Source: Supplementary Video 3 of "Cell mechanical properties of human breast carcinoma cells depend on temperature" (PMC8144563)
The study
The authors bind fibronectin-coated 4.5 µm superparamagnetic beads to cultured MDA-MB-231 and MCF-7 human breast carcinoma cells, pull on the beads with a magnetic needle, and measure cell mechanics (compliance and fluidity) at set temperatures from 25 to 45 °C, with and without cytoskeletal drugs.

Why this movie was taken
It shows a representative MDA-MB-231 cell at 25 °C, measured at the end of an experiment (sessions lasted up to 40 min); other videos show the beginning of the experiment, MCF-7 cells and 45 °C. No drug is mentioned for this cell. Single panel, greyscale, unlabelled transmitted-light-type view at 40-fold magnification; no fluorescent marker. The dark round object on the cell is the bead; the large black cone at the bottom is the needle tip, normally placed 20 to 50 µm from the bead. The protocol is a constant 1 nN force for 2 s, then 2 s without force; which part the 34 frames cover, and the frame interval, are not stated. Scale bar 10 µm.

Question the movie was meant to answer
How do the bead and the cell behave during a force measurement late in the session, and does the cell's appearance indicate whether it is still viable?

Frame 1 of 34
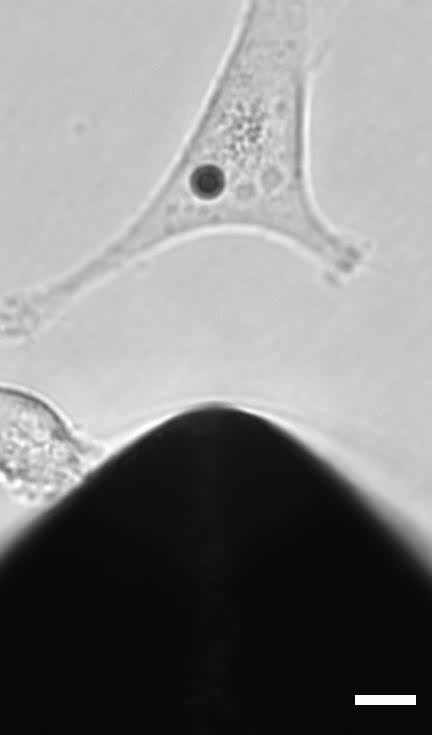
The MDA-MB-231 cell is well spread and still anchored, which argues that it is alive late in the session. Its body tapers into processes ending at ragged, probably adhesive tips, and the edge between the two lower processes curves inward. Such concave arcs are typical of a contractile actomyosin cortex pulling between fixed adhesions. The cell shows no obvious blebbing, rounding or retraction. Granules cluster in the cell body, probably vesicles or other organelles around the nucleus, and a few larger, smooth round bodies beside the bead could be vacuoles or nucleoli; without a label I cannot tell.

The fibronectin-coated bead sits on the cell near the base of the longer process. Fibronectin normally binds integrins, which connect through talin and vinculin to actin, so pulling on the bead loads the cytoskeleton rather than the membrane alone. The needle tip lies about 36 µm away, within working range. Under a 1 nN pull, crosslinked actin should stretch elastically while crosslinks and motors turn over, giving slow creep; after release, incomplete recovery would report the fluid-like part of the response.

One frame cannot show whether force is already on. The granular, thicker neighbour by the needle is less spread, but its health cannot be judged here.

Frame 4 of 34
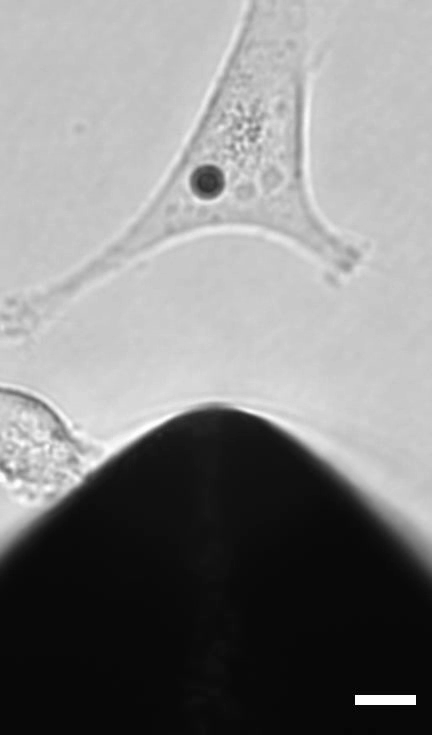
The cell and its bead hold still over these four frames: the bead stays within about 0.02 µm of its first position, and the neighbouring granules, the smooth round bodies, the process tips and the concave edge between them do not shift either. The bead is therefore held by the cell rather than drifting, as expected if its fibronectin coat is engaged by integrins tied to actin.

The lack of creep toward the needle most simply suggests that the force is not yet on. A site stiff enough to hide a pull would have to move by less than about 0.02 µm, and a constant load applied earlier should still produce some creep, so a rest phase is the likelier reading.

The unchanged outline, with no new blebs or retraction, fits a living, anchored cell, but so short a stretch adds little to the case for viability. The granular neighbour is also unchanged.

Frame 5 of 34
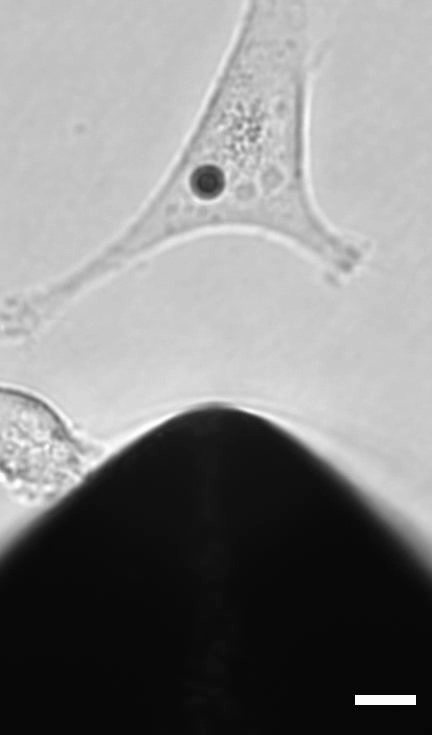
The cell and its bead again show no measurable response: the bead stays centred among the same granules and smooth round bodies, and the process tips and the taut concave edge keep their positions. The integrin-actin attachment therefore still shows neither an elastic jump nor creep. That remains most consistent with a bead not yet under load, though one more frame of unknown duration cannot exclude a very small displacement at a stiff site.

The granular neighbour beside the needle also keeps its smooth rounded margin and its thin projections, with only flicker-level differences in its granules, so there is no sign that the needle is dragging or deforming it. Neither cell blebs or retracts, but this stillness says little about viability, since a fixed or dead cell could also look unchanged over so short a step.

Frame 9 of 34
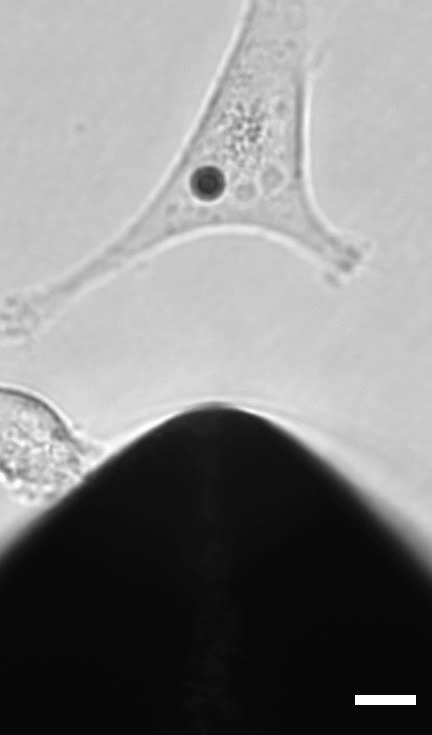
The cell has begun to yield to the magnetic pull. Between frames 7 and 8 the bead jumps about 0.15 µm toward the needle in a single step, and by frame 9 it has moved about 0.21 µm, while the concave edge and process tips keep their places within a few hundredths of a micrometre. A shift of the bead alone, well above its resting jitter of about 0.01 µm, rules out stage drift and marks the onset of force.

The fast first step followed by a smaller one is the shape expected of a viscoelastic cytoskeleton: the crosslinked actin behind the integrin attachment probably stretches almost at once and then starts to creep as crosslinks and motors let go and rebind. In this cell line and others under the same 1 nN pull, the creep follows a weak power law (PMC7417586). Some rolling or sliding of the bead at its attachment could add to the motion.

The distant adhesions carry too little of this load to deform visibly, and the cell shows no blebbing or retraction.

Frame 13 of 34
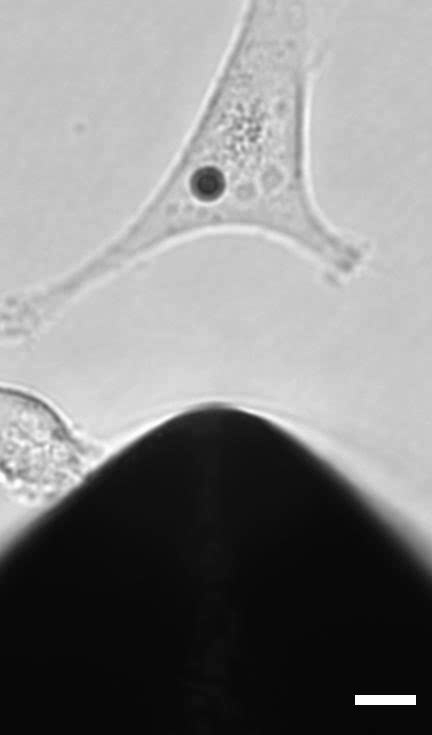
The cell now creeps under the pull. The bead advances from about 0.21 to 0.30 µm from its rest position, so it gains in four frames less than it gained in the first two. This slowing is what power-law creep predicts: the fastest-relaxing links in the actin network probably give way first, and the load passes to slower ones.

The bead's forward motion is steady and it does not return, so the force is evidently still on. The concave edge and the process tips hold their positions, which means that the adhesions anchoring the cell are not being dragged and the deformation stays mostly around the bead. The granules nearest the bead may begin to follow it, but by no more than about 0.05 µm.

The small granules look slightly crisper only because image sharpness changed. Neither this cell nor the neighbour blebs, rounds or retracts, which is compatible with viability but does not prove it.

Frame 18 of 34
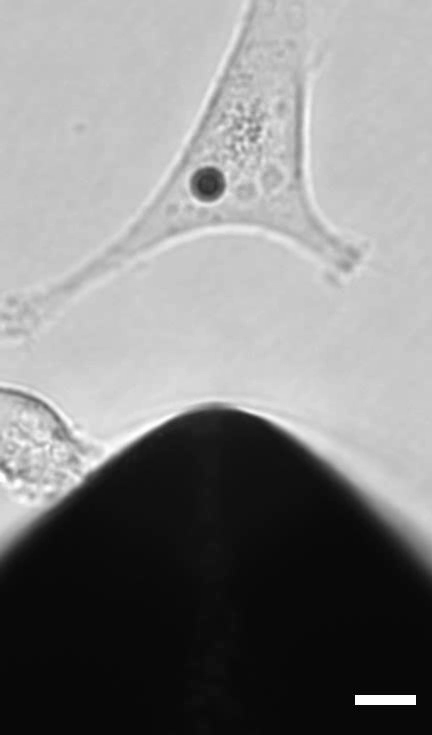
The cell goes on creeping, more and more slowly. The bead moves from about 0.30 µm at frame 13 to about 0.37 µm at frame 18, still toward the needle and with no step back, so the force is probably still constant. The displacement since onset follows a shallow power law rather than a straight line, as in cells whose actin links break and re-form over a wide range of times.

The cytoplasm around the bead is drawn along only weakly: granules within about 8 µm shift by roughly 0.05 µm, about an eighth of the bead's own displacement, and the adhesive tips hardly at all. The strain therefore fades with distance, as expected for a local pull on a connected but anchored cortex, although shifts this small are close to the limit of measurement.

The tips stay anchored and the arc between them stays taut, so the adhesions still balance the cell's tension. Neither cell blebs or retracts, which remains compatible with viability.

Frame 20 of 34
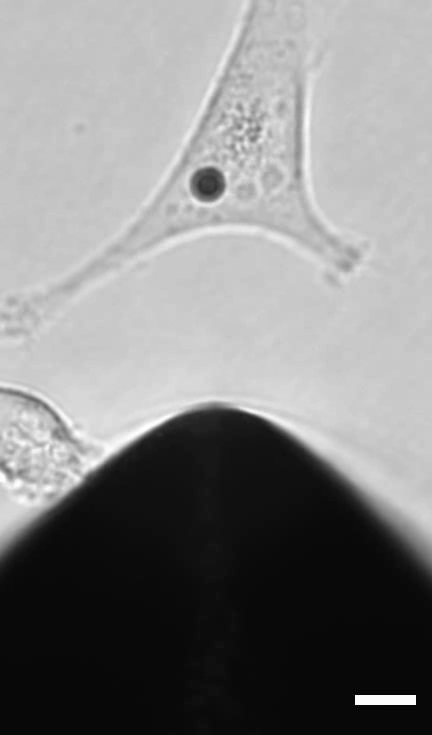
The cell is close to its greatest stretch. The bead reaches about 0.41 µm from rest at frame 19 and sits at about 0.40 µm at frame 20, a difference within its jitter. Creep has become so slow that two frames add only a few hundredths of a micrometre, although the attachment still holds under a pull that has now lasted some 13 frames.

A displacement of about 0.4 µm is roughly a sixth of the bead's radius, so the load is stretching the actin around the bead without tearing the bead loose.

The granules in the cell body keep their pattern. In living cells, motors can carry vesicles at up to about 1 µm per second, more slowly at 25 °C, while many organelles stay caged in the crowded cytoskeleton. Two frames probably last only a fraction of a second, too short for most such movement to show, so the still granules do not argue against viability. The anchored tips and smooth margin without blebs remain compatible with a living cell.

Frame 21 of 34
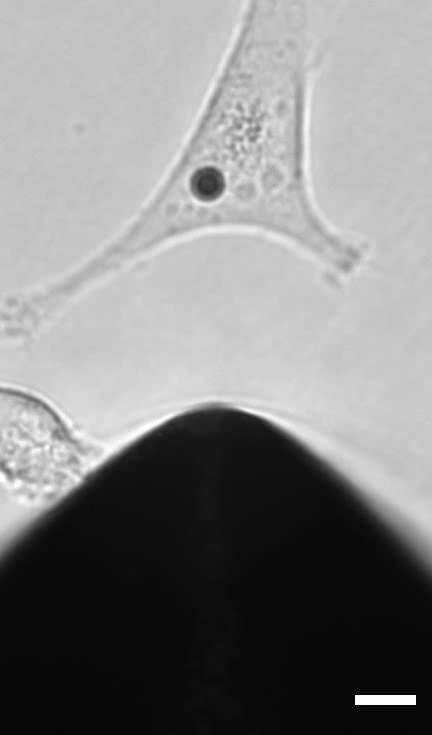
The cell springs back, which marks the end of the pull. In this single step the bead moves about 0.07 µm away from the needle, from 0.40 to 0.32 µm, several times its resting jitter and against the direction of all its movement since frame 8. Stretched actin crosslinks and filaments probably release their stored elastic energy as soon as the magnet is off, giving the fast part of the recovery.

The pull thus spans about 13 frames, from frame 8 to frame 20. If it lasted the 2 s of the protocol, which the frames do not state, one frame is about 0.15 s, and the seven still frames at the start were about one second of rest.

The concave edge and both process tips hold their positions, so the recoil is local to the bead and the cell's adhesions and cortical tension remain in balance. Neither cell blebs or retracts, which adds nothing new on viability.

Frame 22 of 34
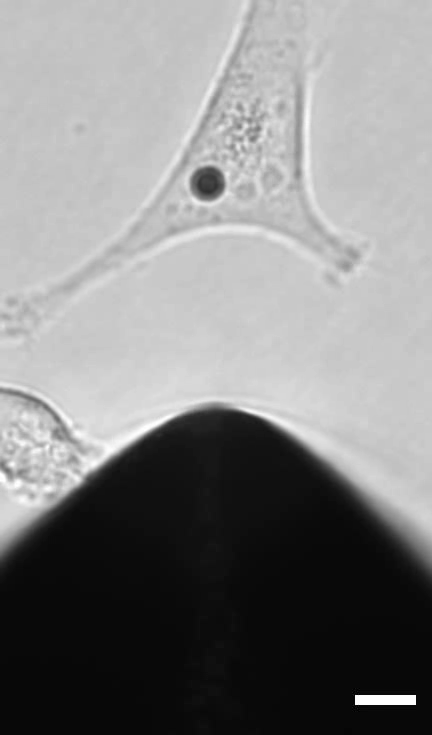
The cell keeps recoiling. The bead moves another 0.05 µm away from the needle, to about 0.27 µm from rest, so about a third of its displacement has been recovered in two frames. Persistence in the same direction confirms that this is elastic recovery, and the second step is smaller than the first, as expected when quickly relaxing links spring back before slower ones.

The granular neighbour is a useful control because it lies right against the needle in this view but carries no visible bead, so the magnetic field should exert almost no force on it. It shows neither a jump when the bead is pulled nor a recoil now. It has only edged toward the needle by less than about 0.1 µm since the start, gradually, perhaps because the needle or medium drifts slightly. The bead's recoil is therefore a response of the measured cell to the force and not a movement of the whole field. Neither cell blebs or retracts, which adds nothing new on viability.

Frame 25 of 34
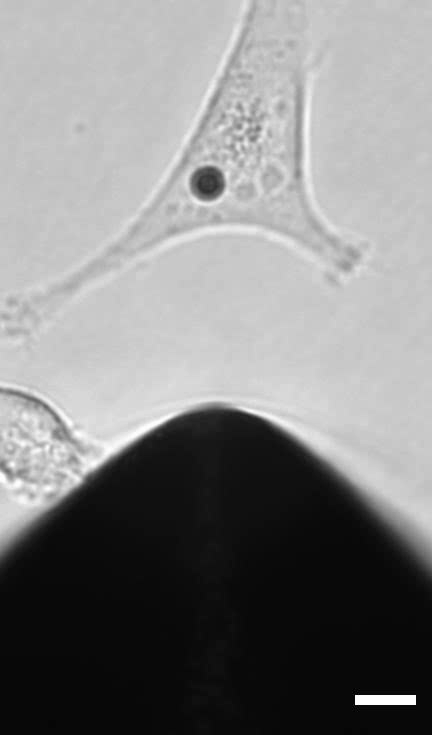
The cell's recovery slows. From frame 22 to 25 the bead drifts back only from about 0.27 to 0.24 µm, after losing about 0.13 µm in the two frames after release. About two fifths of the peak displacement has been recovered, and the rest is returning slowly or not at all.

This two-speed return fits a network that stores part of the work elastically and has lost part of it to flow. Links that broke and re-formed in new places during the pull would now hold the bead forward of its starting point. In other measurements with this kind of tweezer, cells also recovered only partially after a single 1 nN pulse (PMC7417586).

The taut arc and process tips hold, and neither cell blebs or retracts. The granules look crisper at frame 25 only because image sharpness changed, so this is not organelle movement and adds nothing on viability.

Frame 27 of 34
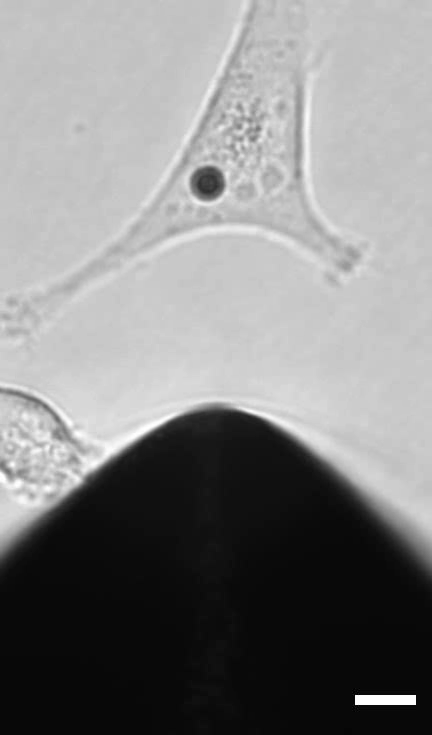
The cell's recovery has almost stalled. The bead stays within about 0.02 µm of its place over these two frames and remains about 0.24 µm nearer the needle than at rest, so the attachment is still displaced although the fast recoil is over. The bead's dark centre and rim also look the same, so there is no sign that it has been lifted out of focus, although slight rolling of a uniform sphere would be hard to see.

The remaining offset could be deformation of the actin network itself, or the bead may have rolled or shifted its footprint on the membrane during the pull. This view from above cannot separate the two, nor show how deeply the bead sits in the cortex.

The taut arc and adhesive tips hold, and neither cell blebs or retracts, which adds nothing new on viability.

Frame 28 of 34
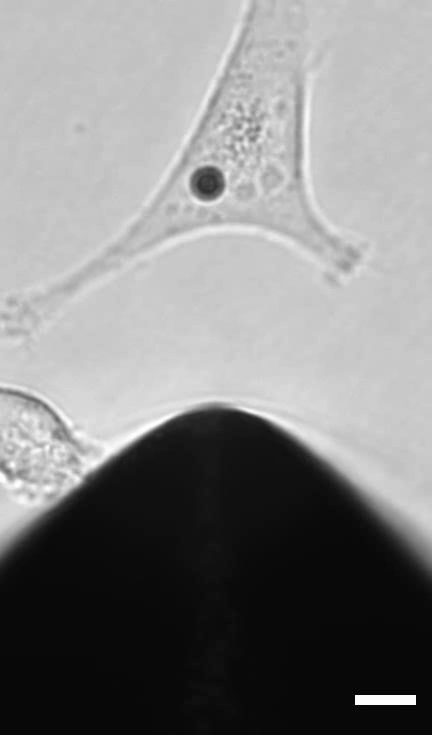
The cell and its bead did not visibly change over this single step. The bead stays about 0.24 µm forward of its rest position, within its jitter, so any remaining recovery of the integrin-linked actin is too slow to see from one frame to the next.

The earlier peak of about 0.4 µm shows that this site yields measurably under the pull. Its displacement is within the few tenths of a micrometre that a nanonewton pull commonly gives at an integrin-bound bead, so the stillness now reflects the unloaded phase rather than an unusually stiff attachment.

The granular neighbour keeps its smooth margin and the projections toward the needle. Neither cell blebs or retracts, and the main cell's tips remain anchored, which adds nothing new on viability.

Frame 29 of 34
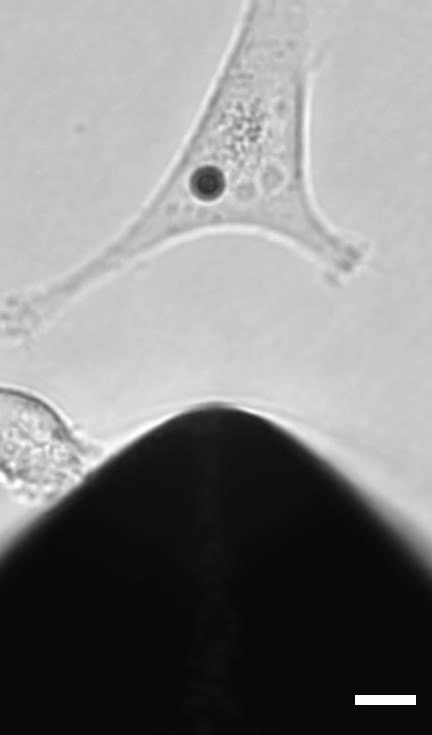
The cell recovers a little further. The bead steps back by about 0.03 µm, to about 0.21 µm from rest, which is small but about three times its resting jitter. Half of the peak displacement has now been recovered. The slow tail probably comes from links in the actin network that relax late, pulling the bead back in small amounts after the fast recoil.

The neighbour's margin and the thin projections that reach toward the needle hold their form. In other spread cells, protrusions commonly advance or retract by only micrometres per minute or less, so a step that probably lasts a fraction of a second would show almost none of that movement. The still edges and anchored tips of both cells therefore say little about whether they are active. The absence of blebbing or rounding remains compatible with viability, without proving it.

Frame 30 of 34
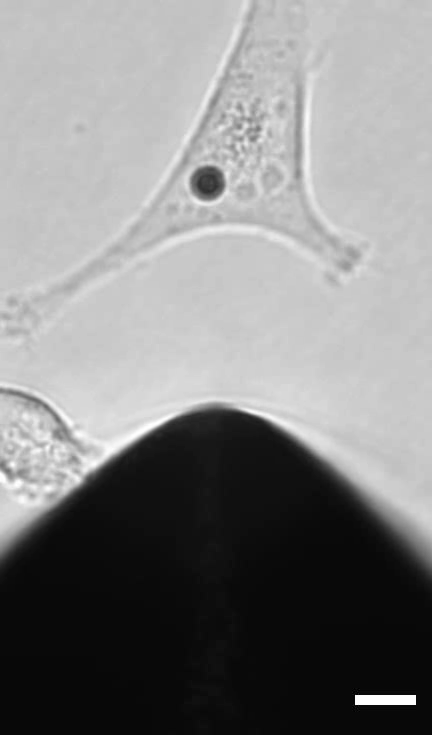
The cell and its bead did not visibly change over this single step. The bead remains about 0.2 µm nearer the needle than at rest, so recovery is no longer measurable from one frame to the next.

The bead has also stayed attached through a complete pull and release. If that pull was the stated 1 nN, many integrin-fibronectin bonds must have shared it, because single bonds of this kind usually break at tens of piconewtons, depending on how fast they are loaded (PMC6712418). The adhesion was therefore strong enough to transmit the force to the cytoskeleton, although the number of bonds cannot be counted here.

The neighbour's margin, granules and projections beside the needle differ only by flicker in this step. Neither cell blebs or retracts, which remains compatible with viability but adds no new support for it.

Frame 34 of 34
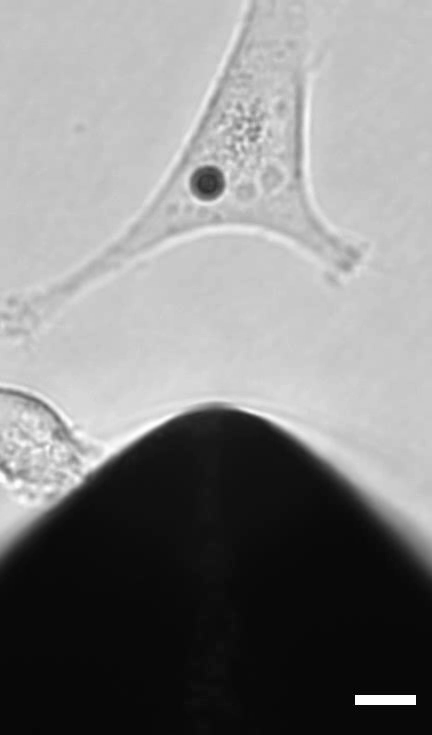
The cell ends the movie with its bead still displaced. From frame 30 to 34 the bead stays at about 0.2 µm from its rest position, half of the 0.4 µm reached at the end of the pull. The other half was recovered, most of it within the first two frames after release. The attachment therefore behaves as a viscoelastic solid-like link that also flows: part of the stretch is stored, and part is lost or returns too slowly to be seen here.

On viability, the main cell keeps its anchored tips and taut concave edge, and it never blebs, rounds or retracts. Dying adherent cells often lose that tension and anchorage, so its appearance late in the session fits a living, contractile cell. This is support rather than proof, because nothing here shows active movement and no viability dye was used. The neighbour has edged about 0.15 µm toward the needle over the whole movie, too gradually to be a response to the pull, and its less spread, granular form leaves its health uncertain.

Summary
The MDA-MB-231 cell stays spread and anchored throughout, holding a concave edge between its adhesive tips, as expected if actomyosin tension balances adhesion. Its fibronectin-coated bead is probably linked through integrins to actin, and it goes through one complete pull and release. Times are frame numbers because the interval is not given.

The bead rests within about 0.02 µm until frame 7. It jumps about 0.15 µm toward the needle at frame 8, creeps ever more slowly to about 0.4 µm at frames 19 to 20, springs back about 0.13 µm in the next two frames, and then recovers slowly to about 0.2 µm by frame 30, where it stays. The cell thus stretches, flows and recovers only about half of the displacement. If the pull lasted the protocol's 2 s, one frame is about 0.15 s. Neither cell blebs or retracts.

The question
The movie answers the first part. The bead stays attached and responds with a fast step, slowing creep, fast recoil and incomplete recovery. The creep is fitted by a power law with exponent about 0.3 to 0.4, the uncertainty coming from when the force began within frames 7 to 8. Exponents for cells usually lie between 0.1 and 0.5 (PMC8523554), and MDA-MB-231 cells at 37 °C averaged 0.46 (PMC7417586). One cell cannot show a temperature effect, and compliance would need the actual force and timing.

The appearance fits viability: anchored tips, a taut edge, and no blebbing or rounding in frames 1 to 34. It does not prove it, since a recently dead cell could look similar, and no active movement or viability dye is shown. Change since the start of the session cannot be judged from this movie alone. In the paper's other videos, a different MDA-MB-231 cell at the start of a 25 °C session moves its bead about 0.75 µm and recovers about two thirds, but different cells and attachment sites vary.

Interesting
1. The cell deforms mainly near the bead. Granules within about 8 µm shift by only about 0.05 µm at full stretch, and the tips and concave edge hardly move. The anchored cortex may confine the strain, or the bead may roll or slide at its attachment. The bead's motion is certain, the granules' is near the limit of measurement. Labelled actin and marked beads, with and without latrunculin, would separate these.

2. Half of the displacement remains after release. Bonds in the actin network may have broken and re-formed, recovery may simply be slow, or the bead may have rolled. The offset is clear, its cause is not. A longer rest phase and repeated pulls at the same site would tell slow recovery from lasting deformation.

3. The neighbour near the needle is rounder and more granular than the measured cell, and it edges about 0.15 µm toward the needle over the movie, gradually and without a step at the pull or the release. Drift of the needle or medium could move a weakly attached cell, while its shape could reflect stress, division or incomplete spreading. The shift is measurable, its cause is not known. Viability dye and time-lapse, with cells away from the needle as controls, would test it.

